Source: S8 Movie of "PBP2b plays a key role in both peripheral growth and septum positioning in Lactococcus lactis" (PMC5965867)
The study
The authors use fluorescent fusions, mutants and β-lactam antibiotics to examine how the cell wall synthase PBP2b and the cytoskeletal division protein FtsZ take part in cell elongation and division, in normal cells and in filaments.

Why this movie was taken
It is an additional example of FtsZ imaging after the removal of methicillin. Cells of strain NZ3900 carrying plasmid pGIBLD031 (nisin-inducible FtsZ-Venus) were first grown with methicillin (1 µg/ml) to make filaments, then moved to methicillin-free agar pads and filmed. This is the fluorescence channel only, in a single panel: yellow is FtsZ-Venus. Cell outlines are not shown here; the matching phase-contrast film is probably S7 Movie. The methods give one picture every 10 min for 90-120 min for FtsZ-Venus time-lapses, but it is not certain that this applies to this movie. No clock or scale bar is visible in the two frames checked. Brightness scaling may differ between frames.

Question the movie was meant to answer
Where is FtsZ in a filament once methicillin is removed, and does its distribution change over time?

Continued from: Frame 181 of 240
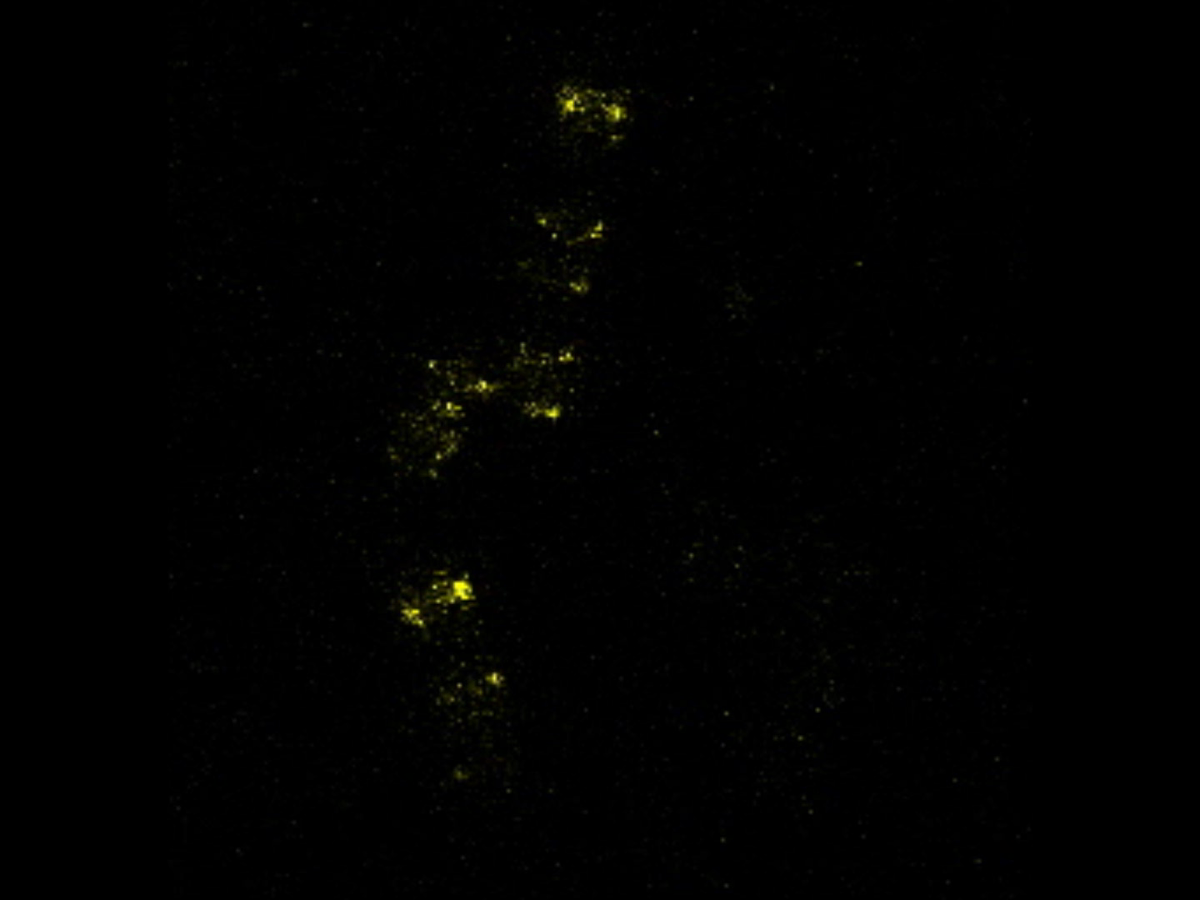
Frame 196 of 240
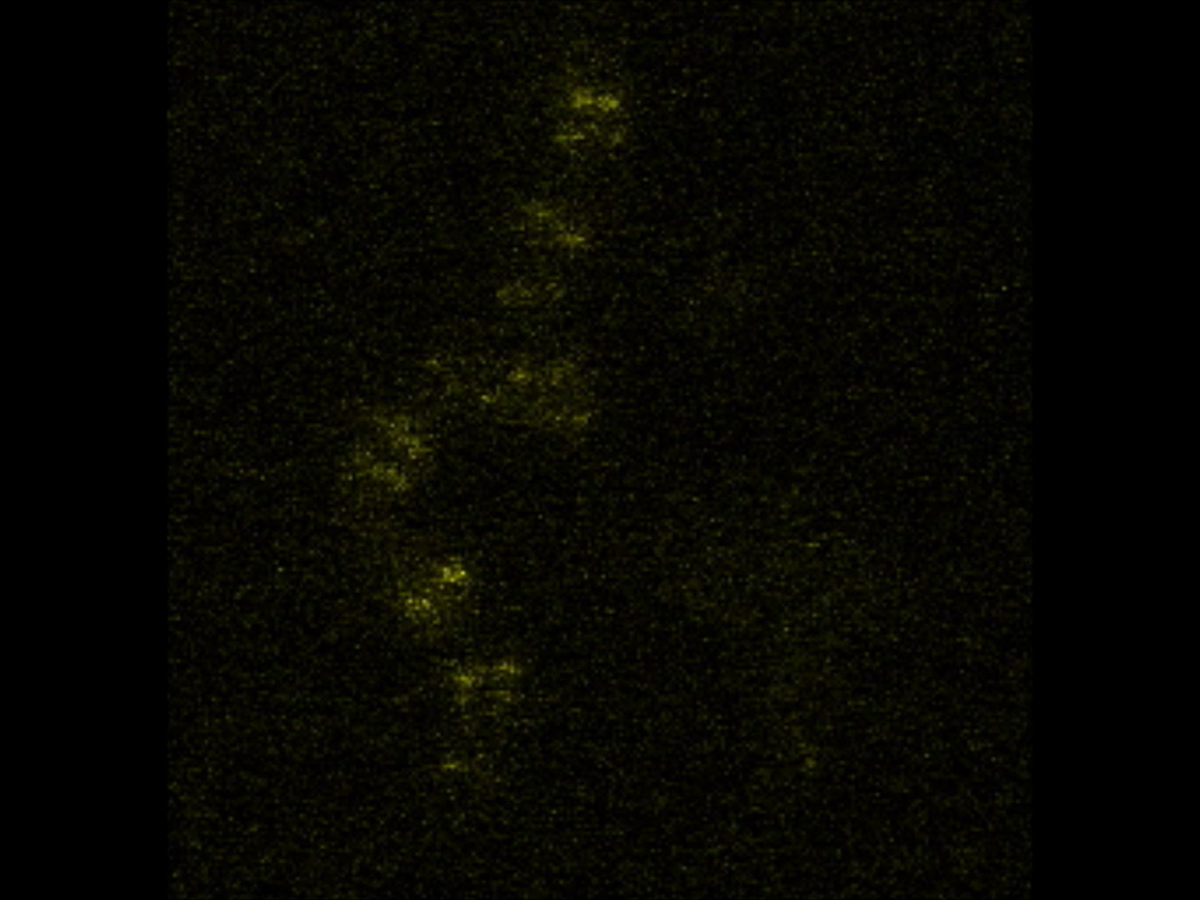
FtsZ appears to be starting another round of site duplication, this time in the daughters formed earlier. The strong outermost near-end assembly now resolves into two parallel bands within one long daughter, where before there was one main band with only a weak spot beside it. The next two near-end bands have moved apart by about a third to a half, but they belong to two different cells with a closing neck between them in the matching phase-contrast film. Their separation therefore reflects new poles and daughters swinging apart, not elongation between sister rings. The inner of the two is weaker, so it may be losing FtsZ or only falling near the noise.

In the middle region, the far-side daughter has shifted outward and now suggests two bands of its own, which fits daughters swinging further around the hinge as they grow. The tilted band in the small compartment beside it has faded, and FtsZ in the near-side daughter has blurred while a further neck appears in that part of the chain.

The far-end assemblies remain full width within three daughters that are now clearly set off from one another. FtsZ-Venus is weaker against the noise overall, perhaps through bleaching, dilution by growth or rescaling, so the blurring and fading do not establish ring disassembly.

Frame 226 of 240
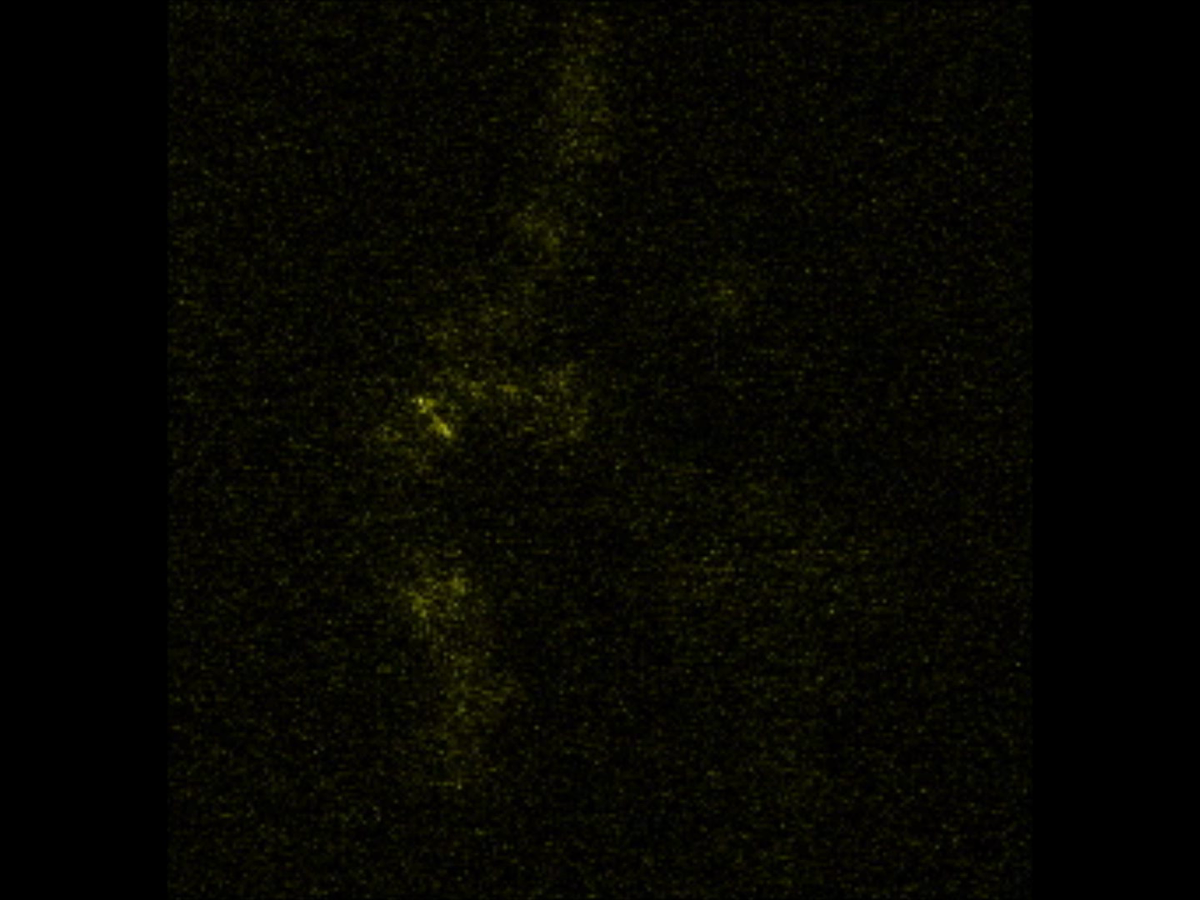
FtsZ still forms one sharp ring beside the hinge, while at most other sites it can no longer be resolved into bands. The far-side daughter of the middle region keeps its two FtsZ sites at about the same spacing: the one nearer the hinge is now a crisp, straight, nearly full-width bar lying across the cell, and the other a faint patch. FtsZ may be condensing in the first, though rotation into edge-on view would look similar. This daughter has also moved back toward its neighbours, so the swinging is not steadily outward; crowded daughters probably push on one another as they grow.

At the near end, the duplicated outermost bands have become an elongated haze. Even so, the matching phase-contrast film shows that daughter with a waist nearly a fifth narrower than its widest part, close to where its stronger band lay before, so division continues where FtsZ can no longer be followed. At the far end, the last two daughters have turned to lie side by side across the chain, so their FtsZ bands no longer line up with it. The cells are still enlarging, so the haze is more likely bleaching, dilution or tilt than a general arrest.

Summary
After methicillin removal, this *Lactococcus lactis* filament used FtsZ rings to mark successive division sites and became a chain of about ten cells. FtsZ polymerizes under the membrane and is known to organize wall synthesis. Cell outlines come from the matching phase-contrast film.

At frame 16 the filament was one body with about five FtsZ bands, one of them already in a waist. FtsZ left that site and the filament divided there by frame 46. By frame 76 the second ring had shrunk to a spot and vanished as the outline pinched apart, leaving three cells with one FtsZ site each. From frames 76 to 136 these sites split into sister rings that moved apart, while facing rings of neighbouring sites kept nearly constant spacing. Wall was therefore probably inserted between the sisters and just outside them. Waists appeared at the sister rings by frame 154, and by frame 181 deep necks stood there. FtsZ had moved to wider rings in the daughters beside them and the small compartments between them, probably recycled from closing septa. The middle cell folded at a constricting hinge. By frame 226 noise hid most rings, although the cells were still growing.

The file holds only 16 different images, each repeated for 15 frames. At one per 10 min they would span 150 min, longer than the stated range, so real times remain uncertain.

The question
FtsZ is in several transverse, ring-like bands along the filament, not in one midcell ring, and its distribution does change. Two of the initial bands are lost at sites that divide (frames 16-46 and 46-76). The remaining sites split into separating sister rings (frames 76-136). FtsZ then leaves these narrowed rings for young, wider ones (frames 154-181).

The movie answers the localization question clearly through frame 154. It answers the redistribution question partly: fading, rescaling and noise weaken frames 166-226, but the phase-contrast film confirms that divisions follow the narrowing rings. The paper's second methicillin-free filament also divides where FtsZ rings shrink to spots. No filament kept in methicillin is shown, so the movies cannot prove that drug removal caused these changes. Venus signal also fades late in the untreated film, so fading need not reflect the drug.

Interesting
1. In both end cells, one FtsZ site became two parallel rings and division followed at both, creating a small cell between them with FtsZ of its own. In the untreated film, by contrast, sister rings ended up in different daughters with the septum between them. A filament may have enough length, or enough delayed septal synthesis, for the sisters themselves to be used first. I am fairly sure of the pattern, less of the cause. FtsZ imaging with fluorescent D-amino acid pulses would show where wall and septa form, and PBP2b depletion should slow ring separation if it drives this elongation.

2. Neighbouring sites took different paths: two closed while those beside them split. Sites may differ in age or septal progress when the drug is removed; one was already waisted in the first image. The asynchrony is clear, but its cause is a guess. Pulse-labelling septa before drug removal would test it.

3. The sharpest fold was within the middle cell, where the outline narrowed between two rings. Uneven splitting of a septum could create a hinge, or crowding could buckle the chain; the second filament also bends at a dividing cell. My confidence in the cause is low. 3D imaging and hydrolase mutants could distinguish these.

